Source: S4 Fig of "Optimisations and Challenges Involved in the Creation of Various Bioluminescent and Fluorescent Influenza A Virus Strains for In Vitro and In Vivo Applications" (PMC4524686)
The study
The authors insert fluorescent or luciferase reporter genes into the PA gene segment of influenza A viruses and test the resulting viruses in cultured cells and in mice.

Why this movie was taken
It tries out one reporter virus in live time-lapse microscopy, without staining. A confluent layer of MDCK cells (dog kidney line) in a glass-bottom dish was inoculated with 2UP_PA_eGFP_sPR, an A/PR/8/34 (H1N1) virus carrying eGFP behind the PA coding sequence, at a multiplicity of infection of 1. Green is eGFP, made from the viral PA segment, so it reports viral gene expression; no other marker is described. Single panel, confocal, 10x objective, each frame a 3x3 tile scan about 1.92 mm wide (the paper prints nm, apparently an error). One image every 30 min for about 72 h; the clock at upper right gives hours post-inoculation. Scale bar 250 µm.

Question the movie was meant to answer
How does the eGFP signal in the inoculated cell layer behave over time, and what happens to the cells?

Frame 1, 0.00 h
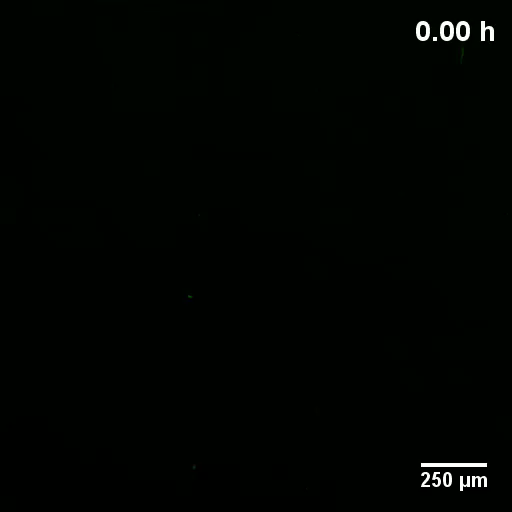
The system is a closed sheet of MDCK kidney epithelial cells meeting an influenza virus that carries eGFP in its PA segment. From other work, the virus binds sialic acids on the cell surface, is taken up into endosomes, and fuses at low pH through its haemagglutinin. Its eight negative-sense RNA segments then enter the nucleus, each packaged with nucleoprotein and the PB1-PB2-PA polymerase. Because the genome is negative-sense, no eGFP can be made until that polymerase transcribes the PA segment and host ribosomes translate the message, so a glowing cell is one expressing viral genes. At a multiplicity of 1, random delivery predicts that about 63% of cells receive at least one infectious particle and the rest none. The movie can therefore test how synchronously the first cells switch on, whether later cells follow through spread, and how long expressing cells survive.

At 0 h the layer has no detectable reporter expression: the field is dark, with no cell-shaped signal. The few faint specks are too sparse and too early to be new eGFP, and are probably autofluorescent debris or dead cells. Darkness here does not mean cells are absent or virus-free; uninfected and newly infected cells look the same, since only eGFP gives contrast.

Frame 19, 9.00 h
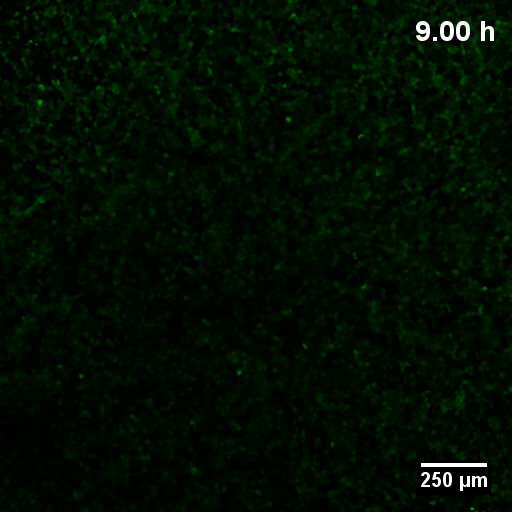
The inoculated cells have moved from a silent phase into viral gene expression, nearly together. The layer stays dark through 4.5 h, barely rises above background at 6 h, then lights up in cell-sized patches across the whole field by 7.5 h and brightens further by 9 h. The lag probably combines entry, nuclear import and primary transcription with eGFP folding and the detection limit, so transcription began before the glow. In MDCK cells given wild-type PR8 at high multiplicity, viral RNA synthesis already levels out by about 4 h (PMC4947482). The steep rise here may therefore owe more to translation and eGFP accumulation from copied PA segments than to continuing genome copying, although a lower dose would delay both.

Expression appears dispersed rather than spreading from foci, so most of these cells were probably infected by the inoculum, not by neighbours. Brightness differs between cells, with dark gaps among them, as expected from uneven particle delivery and variable replication; the broad regional difference could partly be focus. The early specks stayed unchanged through the dark phase, supporting debris. No loss of cells is evident yet.

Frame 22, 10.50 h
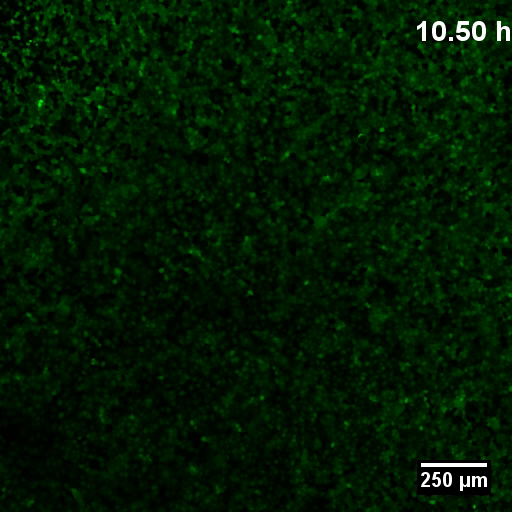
The infected MDCK cells are in a sustained phase of viral protein production, and eGFP climbs at each half-hour step without levelling off. Cells already glowing brighten while fainter neighbours become visible, so scattered patches merge into a nearly continuous expressing sheet, including the central and lower regions that were almost dark at 9 h. Amplified PA templates probably keep feeding translation while stable eGFP accumulates.

Most newly visible cells are probably slower first-round infections. In other work progeny begin budding roughly 6 to 8 h after entry, and this layer needed about 6 h to become detectable, so second-round cells should mostly appear later. No expanding foci contradict this.

Small dark gaps persist, and could be uninfected cells, cells lacking a working PA segment or polymerase, or true spaces. A few compact bright spots appear, perhaps cells rounding up, but the layer as a whole shows no clear detachment, so high expression precedes any widespread cell loss.

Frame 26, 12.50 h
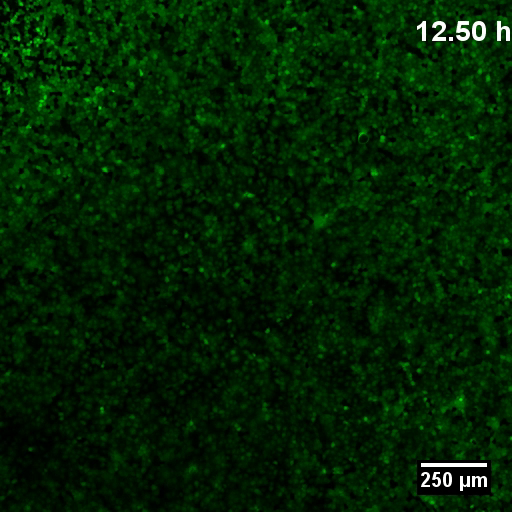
The infected MDCK layer is still accumulating viral protein, but more slowly, and many of its dark places are now filling in. Mean eGFP roughly doubled between 9 and 10.5 h, yet gains only about a third over these two hours, in established bright patches and in the dimmer centre alike. Translation therefore still outpaces eGFP loss, while the shared surge is easing.

In the brightest region, dark gaps between expressing cells shrink from about a quarter of the area to about a sixth, because cells or cell edges there begin to glow. Most are probably slower first-round infections. In other work, MDCK cells given PR8 at high multiplicity reach their full rate of virus release between 4 and 8 h (PMC4947482). If new infections again need about 6 h to glow, the first second-round cells could also be among them, and the reporter cannot separate the two.

The gaps that stay dark look sharper, but brighter neighbours alone would do that, so there is no clear sign of cells contracting. The layer still appears continuous and no expanding foci are seen, so widespread cell loss has not begun.

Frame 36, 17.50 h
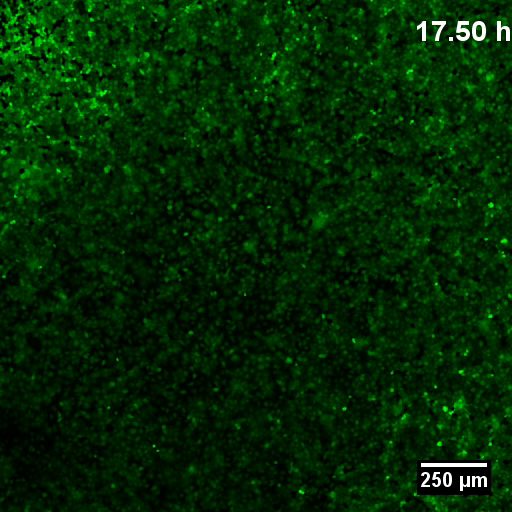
The infected layer is leaving its shared rise in expression and becoming uneven. eGFP keeps building in the already bright region and along the opposite side of the field, while the centre and the dimmest areas stay near their 12.5 h level. In those dim areas, production may now only balance loss as host translation and resources fail, though focus drift could also contribute.

Small, intensely fluorescent bodies multiply, most clearly from about 15 h. They are probably infected cells rounding up and concentrating their eGFP, an early cytopathic change. The timing fits other work, in which MDCK cells given PR8 at high multiplicity show condensed and fragmenting nuclei from about 16 h (PMC4947482), although some bodies could simply be very strong expressers.

Dark gaps in the bright region go on closing, from about a sixth of its area to about a tenth, and less than half of the area dark at 12.5 h is still dark. Late first-round cells and second-round cells could both be switching on. The few gaps that keep their shape are probably true spaces or non-expressing cells. Spread need not form expanding foci here, because any uninfected cells already sit among infected ones and would simply fill in. In other work, spread in MDCK cultures depends on trypsin cleaving haemagglutinin; whether it was added is not stated. Most of the sheet remains in place.

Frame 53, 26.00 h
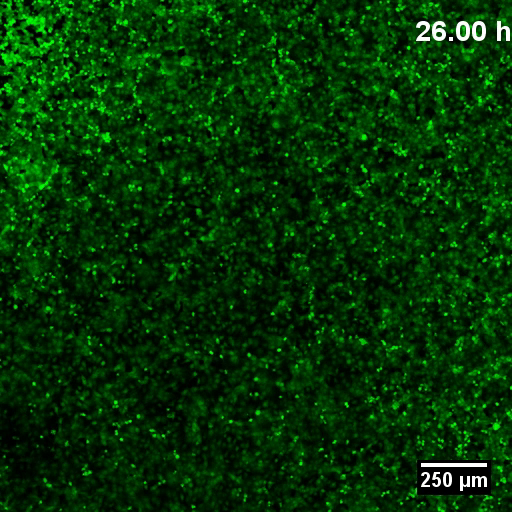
The infected layer is shifting from protein accumulation to cytopathic change, cell by cell. Compact, intense eGFP bodies multiply throughout the interval, first in the brightest region and along the opposite side, then across the centre and lower areas by 24.5 to 26 h, leaving the sheet granular. They are about 11 µm across, roughly a rounded cell or smaller, so they are probably infected cells shrinking and losing adhesion, as in the apoptosis known in influenza-infected MDCK cells. Their retained eGFP suggests that membranes are still largely intact; lysed cells would lose it.

Many bodies form short chains, some beside dark gaps. In the brightest region the gaps, which had been closing, now widen again, mostly at new places, so contraction or local cell loss has become more plausible. One broad, bright central patch draws into a dense clump about 45 µm across by 20 h, then vanishes between 23.5 and 24 h. So sudden a loss favours a contracted group of cells coming loose over slow leakage.

eGFP still rises overall, by about half in the dim areas but only about a fifth in the brightest region, so the plateau in the dim areas was temporary. Late first-round or second-round infection could contribute, but no expanding foci mark spread. Most of the sheet remains.

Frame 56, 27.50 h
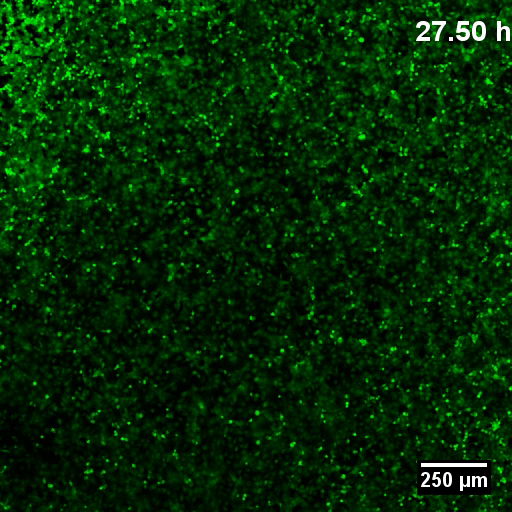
The infected layer is holding near its highest eGFP so far, with synthesis and loss probably close to balance while rounded cells stay put. Field-wide eGFP is highest at 26 to 27 h. It then drops by about a fifth in the last half hour, in every region at once, but a similar drop at 25 h reversed within an hour. Cells could not lose and regain that much protein so fast and so uniformly, so a small focus shift is the likelier cause, and no net decline can be claimed yet. The darker spaces that stand out beside and below the brightest region at 27.5 h belong to the same drop.

The compact bodies fade less than the spread-out signal between them, which would also follow if flat cells slip out of focus sooner than dense, rounded ones. Their number hardly changes and most hold their positions, so rounding still outpaces visible detachment.

Local change is clearer. Near the brightest region, a tight group of very small bodies emerges, perhaps apoptotic fragments, and a neighbouring bright cluster shrinks without vanishing. No expanding focus suggests new spread.

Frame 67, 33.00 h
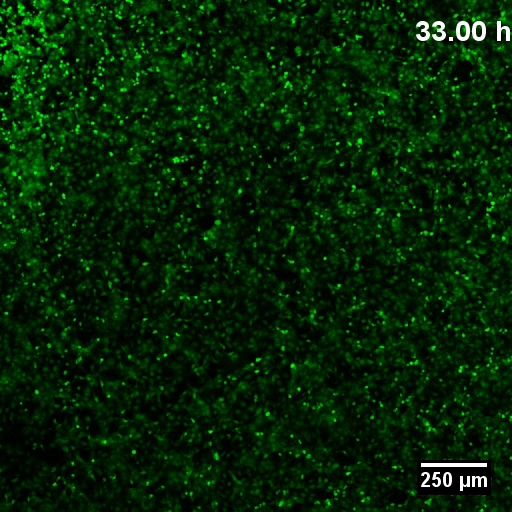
The infected layer has passed its peak, and eGFP is now lost faster than it is made across the whole sheet. Averaged over its half-hour swings, the signal falls by about a quarter from its level at 26 to 27 h. The loss is deepest, up to a third, beside the originally brightest region and along the opposite side, and about a fifth in the centre and lower areas, where cells switched on more weakly and kept gaining longer.

Compact bodies thin out less than the diffuse signal, by little more than a tenth overall. Most rounded cells therefore stay attached, and the fall probably comes mainly from spread cells that shrink, stop translating or leak eGFP. For comparison, most MDCK cells given wild-type PR8 at high multiplicity had already detached by 28 h (PMC4947482); this layer dies more slowly, perhaps because of the lower dose or an attenuating insert.

A rounded gap opens near the centre by 28.5 h and persists beside bright cells, fitting local loss of cells or retraction of neighbours. Above it, a round body about 25 µm across forms by 31 h with a short row of small bodies alongside, and by 33 h it is breaking up, probably fragmentation. A further cluster, near the field's edge, condenses by 29.5 h and is gone by 32 h, perhaps a loose clump of dying cells. No expanding focus marks new spread.

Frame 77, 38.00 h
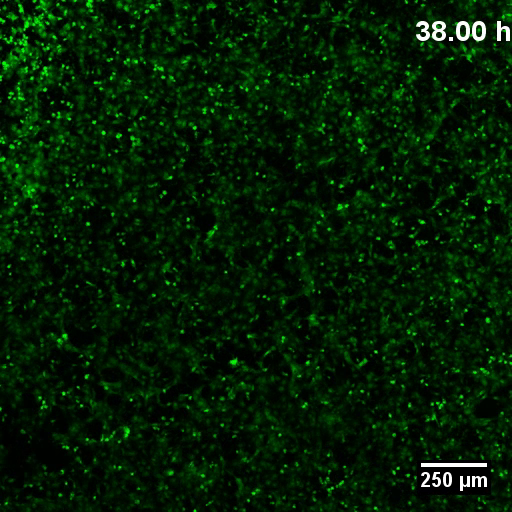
The infected sheet is starting to lose continuity, as cells die and the remaining ones pull apart. By 38 h more rounded dark gaps interrupt the centre, lower area and one side, and several are bordered by drawn-out, eGFP-positive strands that were less evident at 33 h. These are probably still-attached cells stretched between openings as neighbours retract or detach. Some gaps could instead be fluid-filled domes, which MDCK sheets form in other work, lifting cells out of focus.

The gap near the centre persists, and its bright neighbour becomes a narrower, elongated body along the rim. Above it, the round body breaks at 33.5 h into a knot of small bodies, which stay together until about 35.5 h and then dwindle to a remnant by 36.5 h. This stepwise break-up fits apoptotic fragmentation followed by slow loss of the pieces. Another compact cluster appears below the centre by 37 h and remains.

eGFP falls by about a fifth across the field, not only beside the brightest region, while most compact bodies remain. Loss from spread cells therefore still exceeds synthesis layer-wide. No expanding focus suggests spread.

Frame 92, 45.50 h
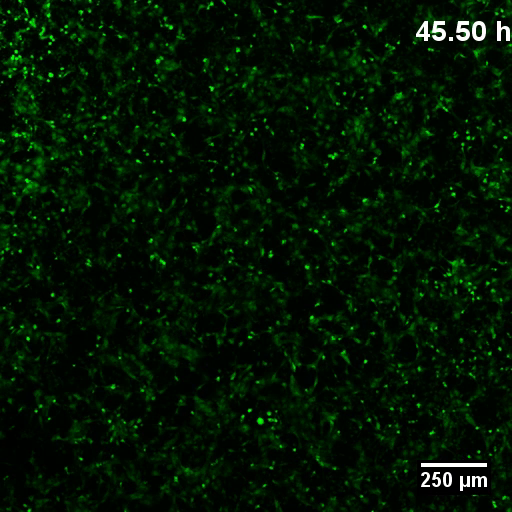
The infected epithelium is breaking up from a sheet into a loose network, as cell loss and retraction now clearly outrun viral protein production. Diffuse eGFP falls gradually across much of the field, most plainly in the originally brightest region, where many compact bodies also disappear. Surviving bodies stay sharp and bright, so focus alone is unlikely to explain the loss; cells are probably detaching or leaking eGFP after membrane failure.

Dark gaps widen and some merge into irregular spaces crossed by thin, branching eGFP-positive cells. This favours loss and retraction over domes for many gaps, though some rounded ones remain ambiguous. Beside the central gap, the bright elongated body becomes a thinner, branched strand, suggesting an attached cell stretched as its neighbours withdraw.

The compact cluster below the centre is gone by 40.5 h. Lower down, an unusually large round body with small satellites stands out by 45.5 h, perhaps a swollen dying cell or a clump of remnants. Patches of diffuse expression survive at the field's edge, so death remains uneven, and no expanding focus appears.

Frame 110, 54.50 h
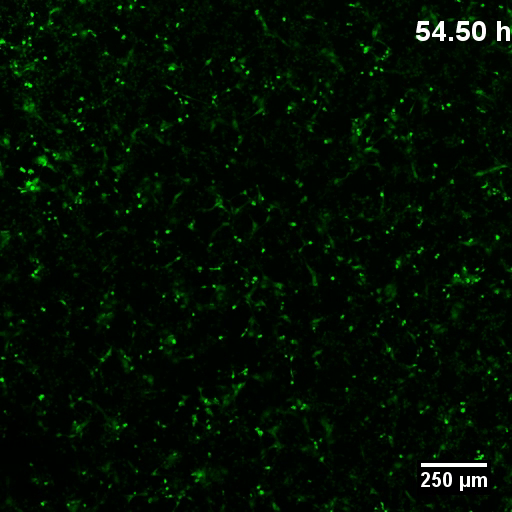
The infected epithelium has passed from a broken network to scattered survivors and remnants, as cells that had kept their eGFP die or retract one after another. Diffuse expression drops steadily, compact bodies fall to little more than half their number, and by 54.5 h mostly isolated spindle or star-shaped cells remain between them. These shapes suggest cells still anchored at a few points after losing their neighbours.

One surviving patch near the field's edge shows a local collapse. Its broad, glowing cells hold through 48.5 h, draw into a smaller island with a taut lower border by 51.5 h, then condense into bright clumps by 54.5 h, probably contraction followed by rounding and death. Elsewhere a thin strand carries a row of beads, perhaps a fragmenting process. The strand beside the central gap shrinks to a small remnant and is gone by 50 h. The large round body vanishes between 45.5 and 46 h; a loss that abrupt fits detachment or sudden membrane failure.

Fine, faint specks now litter the cleared areas, probably membrane-bound cell fragments. No new expressing focus appears.

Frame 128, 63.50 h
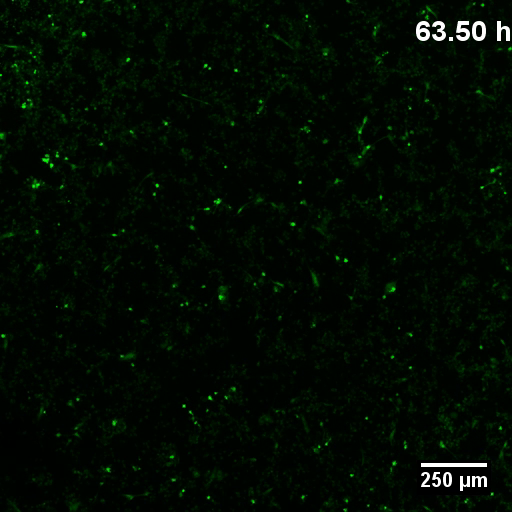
The last survivors are finishing the sequence the sheet began a day earlier: contraction, rounding, fragmentation, then loss of eGFP. Expressing cells and compact bodies thin out gradually from 54.5 to 63.5 h, with no sudden layer-wide collapse, so deaths remain asynchronous.

Individual cells show the order. Near the originally brightest region, one spread cell has a trailing process that breaks into beads by 58 h; its body then rounds and splits into small bodies by about 60.5 h. Its neighbour stays broad and glowing through 61 h, then breaks into a tight cluster between 61.5 and 62.5 h. Near the centre, a star-shaped cell loses its arms one by one, keeping a long one until about 62 h, and its body becomes a knot of small pieces by 63.5 h. A long spindle-shaped cell beside it collapses to a compact body by 59.5 h. Once begun, the final collapse therefore takes only an hour or two. This pattern fits apoptotic shrinkage and fragmentation, though no death marker confirms it.

A few cells in the middle of the field look brighter as they become compact, probably concentrating existing eGFP, although residual synthesis is possible. Some spindle-shaped cells and thin strands still hold on. Faint specks persist, while no expanding focus suggests new infection.

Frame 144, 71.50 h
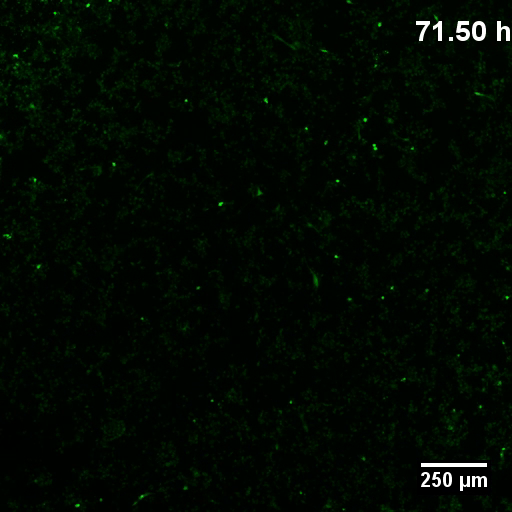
The culture is reaching the end of its visible infection, as the remaining eGFP-positive cells collapse and their compact remnants go dark. Loss is gradual across the field: by 71.5 h only scattered bodies, a few thin strands and faint specks remain.

Single remnants, however, go dark abruptly. A spindle-shaped cell in the lower half condenses by 65 h into a round body that stays bright through 70 h, then loses most of its eGFP within an hour and leaves a faint trace in the same place. That fits late membrane failure with leakage of eGFP, as in secondary necrosis after apoptosis, rather than detachment. The tight cluster near the originally brightest region dwindles to one clump that is still bright at 67.5 h and absent at 68 h, which detachment could equally explain. A branched remnant near the centre keeps an arm until 67.5 h, then becomes a compact body. One spindle cell in mid-field holds its shape throughout and stays visible, so bleaching alone is unlikely.

The specks keep their positions for hours and are probably attached debris. No new focus appears, suggesting few susceptible cells remain or that spread is inefficient; unlabelled survivors would be invisible here.

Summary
The MDCK sheet ran through one largely shared cycle of influenza gene expression and was then destroyed cell by cell. eGFP requires the viral polymerase to transcribe the PA segment, so the layer stayed dark through 4.5 h, barely glowed at 6 h, and lit up across the field by 7.5 to 9 h. That dispersed onset fits infection mostly by the inoculum. Expression merged into a nearly continuous sheet by 10.5 h, many remaining dark gaps filled in by 17.5 h, and eGFP built up unevenly to a layer-wide peak at about 26 to 27 h, probably through genome amplification and accumulation of stable eGFP.

Compact bright bodies multiplied from about 15 h, probably rounding cells that still held their eGFP. After 27 h the signal fell everywhere, about a quarter by 33 h, while most compact bodies stayed attached. Gaps bordered by stretched cells opened by 38 h, the sheet was a loose network by 45.5 h, and isolated spindle or star-shaped cells and remnants were left by 54.5 h. These contracted and fragmented asynchronously, leaving scattered bodies, strands and faint specks at 71.5 h.

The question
The movie answers the signal half clearly and the cell-fate half partly. eGFP is absent at 0 h, widespread by 9 h, layer-wide at 12.5 h, and high but granular at 26 to 27.5 h. It peaks at 26 to 27 h, halves by about 42 to 43 h and is nearly gone at 71.5 h. Swings of up to a fifth between half-hour images, probably focus, prevent a sharper peak time.

Expressing cells round up, retract, fragment and disappear, as the 26, 45.5 and 54.5 h frames show, so strong cytopathic damage is well supported. The mode of death is not shown. Some clumps vanish within half an hour, fitting detachment, whereas one rounded cell faded in place near 70 h, fitting leakage. Cells that never expressed eGFP, or virus that lost the insert, would be invisible.

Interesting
By 10.5 h expressing cells covered roughly 70 to 90% of the area, at or above the 63% expected at a multiplicity of 1, and too early for much second-round infection. In other work 70 to 98% of virions fail to express a full set of segments (PMC10395763); such particles escape a titre, yet some could still light a cell if they bring PA and the rest of the polymerase machinery. Blur between neighbouring cells would also inflate the figure. Confidence is low to moderate. Counting nucleoprotein-stained and eGFP-positive cells at 9 h over a dose series would test it.

Some cells stayed spread or spindle-shaped and eGFP-positive long after their neighbours vanished, one in mid-field to 71.5 h. They might carry defective genomes, mount a stronger interferon response, or have been infected late. The persistence is clear, the cause unknown. Live-cell dyes plus single-cell RNA sequencing of late eGFP-positive cells could separate these.

No expanding focus appeared at any stage, but this says little about spread. First-round infection was so dense and dispersed that second-round cells would fill gaps rather than form foci; inefficient haemagglutinin cleavage, or spread by virus lacking eGFP, would also look like this. I am fairly sure of the absence, but not of the reason. Repeating at very low multiplicity with and without trypsin, staining nucleoprotein and sequencing progeny PA segments, would distinguish them.

